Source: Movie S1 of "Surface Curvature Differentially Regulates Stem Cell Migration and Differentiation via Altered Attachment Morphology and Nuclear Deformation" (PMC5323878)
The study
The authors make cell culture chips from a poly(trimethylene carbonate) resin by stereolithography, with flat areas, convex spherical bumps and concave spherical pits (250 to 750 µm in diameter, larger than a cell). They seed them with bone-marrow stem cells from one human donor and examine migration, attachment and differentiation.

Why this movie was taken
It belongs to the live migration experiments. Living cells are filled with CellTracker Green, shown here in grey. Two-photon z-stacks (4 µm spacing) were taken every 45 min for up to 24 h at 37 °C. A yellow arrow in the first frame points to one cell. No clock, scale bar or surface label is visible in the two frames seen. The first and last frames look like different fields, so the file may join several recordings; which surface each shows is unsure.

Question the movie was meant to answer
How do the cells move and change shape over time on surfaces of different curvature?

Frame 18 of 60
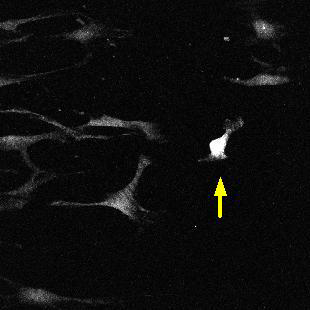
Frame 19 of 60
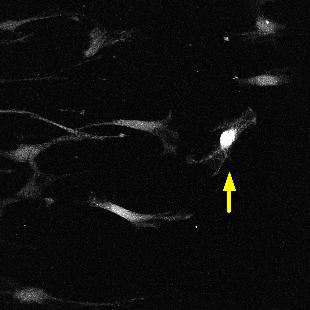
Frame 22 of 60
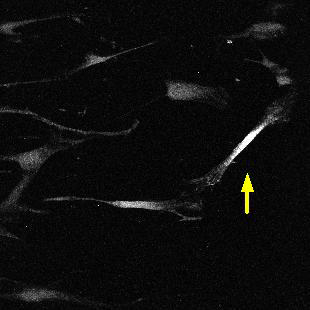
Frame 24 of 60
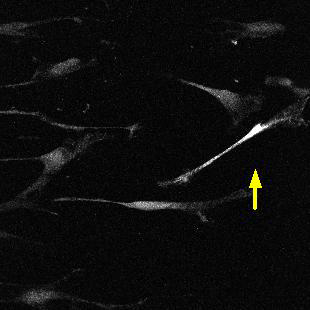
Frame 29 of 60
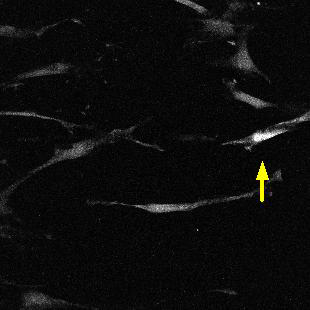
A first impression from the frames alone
Processes of several cells return to sites of old cell residue. Seen: specks remain near where the arrowed cell's rear let go at frame 18. Later cells place thin processes onto or through this cluster: a side thread in frame 46, a downward arm in frame 51, and a long oblique arm in frames 56-60. At the knobs, a crowd cell's corner (39), the arrowed cell's arm (46-51), the lower cell's thread (48-51) and a multi-armed cell (60) all reach close. Inference: residual membrane, bound integrin or matrix, or released signals could make these sites preferred footholds. The two specks left at frame 4 are passed without such clear targeting, so residue type or chance matters. Known: migrasomes can carry signals in other systems, but the residue here is not identified.

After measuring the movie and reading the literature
Stem cell arms crossing bits of old cell
Moving stem cells in a curved pit leave small glowing fragments that other cells later touch or cross, but as a set the seven fragments singled out here were not visited detectably more than nearby random spots.

When a stem cell drags itself forward, its rear often tears free and leaves scraps behind. The first reader proposed that in this movie the scraps become meeting points for other cells. The test this needs, comparison with matched random spots, came out against it; separation in depth and molecular labels cannot be tested here.

The scraps are there. The field slides about 15 pixels downward over the recording; once that is removed, some specks stay fixed for tens of frames, beginning near where the arrowed cell's rear let go around frame 18. Most of the listed approaches exist too, though the long oblique arm of frames 56-60 lies below most specks.

The histories differ from the account given. Other cells also cross, and probably feed, the upper cluster. The left knob appears where a crowd cell's tip had been. The right knob shifts about 30 pixels toward the arrowed cell while a nearby ball stays still, with a beaded line between: more like a strand still attached than a return, though no force was measured. The two frame-4 specks mark the arrowed cell's own former front tips, and other cells do reach them.

Do processes come more often than chance? Each residue was erased, so it could not pose as part of a cell, and compared with nearby sites treated identically. At the seven named residues, tips were present in 17 residue-frames against 15.2 expected, and cells in 47 against 42.2; across all thirteen there was no excess either. Four visibly dwelling tips, pooled, were detected by the same test (21 against 4.8, p=0.02).

Some results point the other way. One of the seven, an anchor remnant, had 21 contact-frames against 8.4. One frame-4 speck had 9 tip-frames against 2.9, and the pair 12 against 4.3, without longer contact. Unerased visit counts were slightly raised in some settings. These were singled out afterwards, and two in 26 single-residue tests is near chance. With one field, a modest preference could hide.

The pictures are projections through a curved pit with cells spanning off its wall, so some contacts may be overlaps in depth. The other movies show fixed cells.

The source text and figures examined do not discuss residues. Mesenchymal stem cells are known to leave migrasomes and membrane tracks, and cancer cells follow fibroblast tracks. What remains here is ordinary residue and, most likely, chance traffic.

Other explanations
1. Residue is a preferred foothold (integrin, matrix, membrane track, signal). For: known in other systems; 1 of 7 named residues and 1 of 2 'frame 4' specks individually raised. Against: no pooled excess; no molecular label; two in 26 tests is near chance. About 0.15.
2. Residue still tethered to its donor, so a 'return' is a persisting fibre. For the knob and arrowed cell: a beaded line above background in every block of frames 37-60, and the knob moves toward that cell while the ball does not. Against: dim in 41-44, low resolution, no force measured. About 0.6 for this one contact; not an account of the rest.
3. Overlap in depth. Fig. 2B shows projections and cells spanning off the pit wall. Probably explains some crossings; untestable here.
4. Image artefact. Drift was corrected; specks last tens of frames. Rejected for the specks.

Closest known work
Nearest: PMC10431708 (opened): fibroblasts, and also mesenchymal stem cells, leave beta5-integrin membrane tracks, stable for days, that cancer cells adhere to and follow. Same kind of idea; responders there are cancer cells and adhesion was tested.
PMC9926842 (opened): human bone-marrow MSCs leave retraction-fibre networks and detached migrasomes that attract haematopoietic cells. Same cell type; flat fibronectin-coated glass, labelled structures, blood-lineage responders.
PMC8257581 (opened): MDCK cells deposit fibronectin/laminin footprints that bias their later path; epithelial cells on micropatterns.
PMC7190671, PMC9091308 (abstract listing only): migrating cells and exosome or vesicle trails.
Left as new: nothing established. MSC-to-MSC use of remnants in a concave pit is only an untested possibility.

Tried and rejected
Annulus contact test, six settings plus a thin-process version: contact fraction near chance for all 13, visits mildly raised and unstable. Unerased tip counts looked enriched at 6 px (31 vs 15.9, p=0.02) but not at 9 px (43 vs 33.3, p=0.20); with erasure, 8 px, 35 vs 33.1, consistent with a bright speck joining a passing process and faking a tip. Line profile between the knobs was uninformative: end points missed the moving thread and controls crossed other cells. Single-site positive controls are underpowered; only pooled ones count. Other movies: fixed cells.

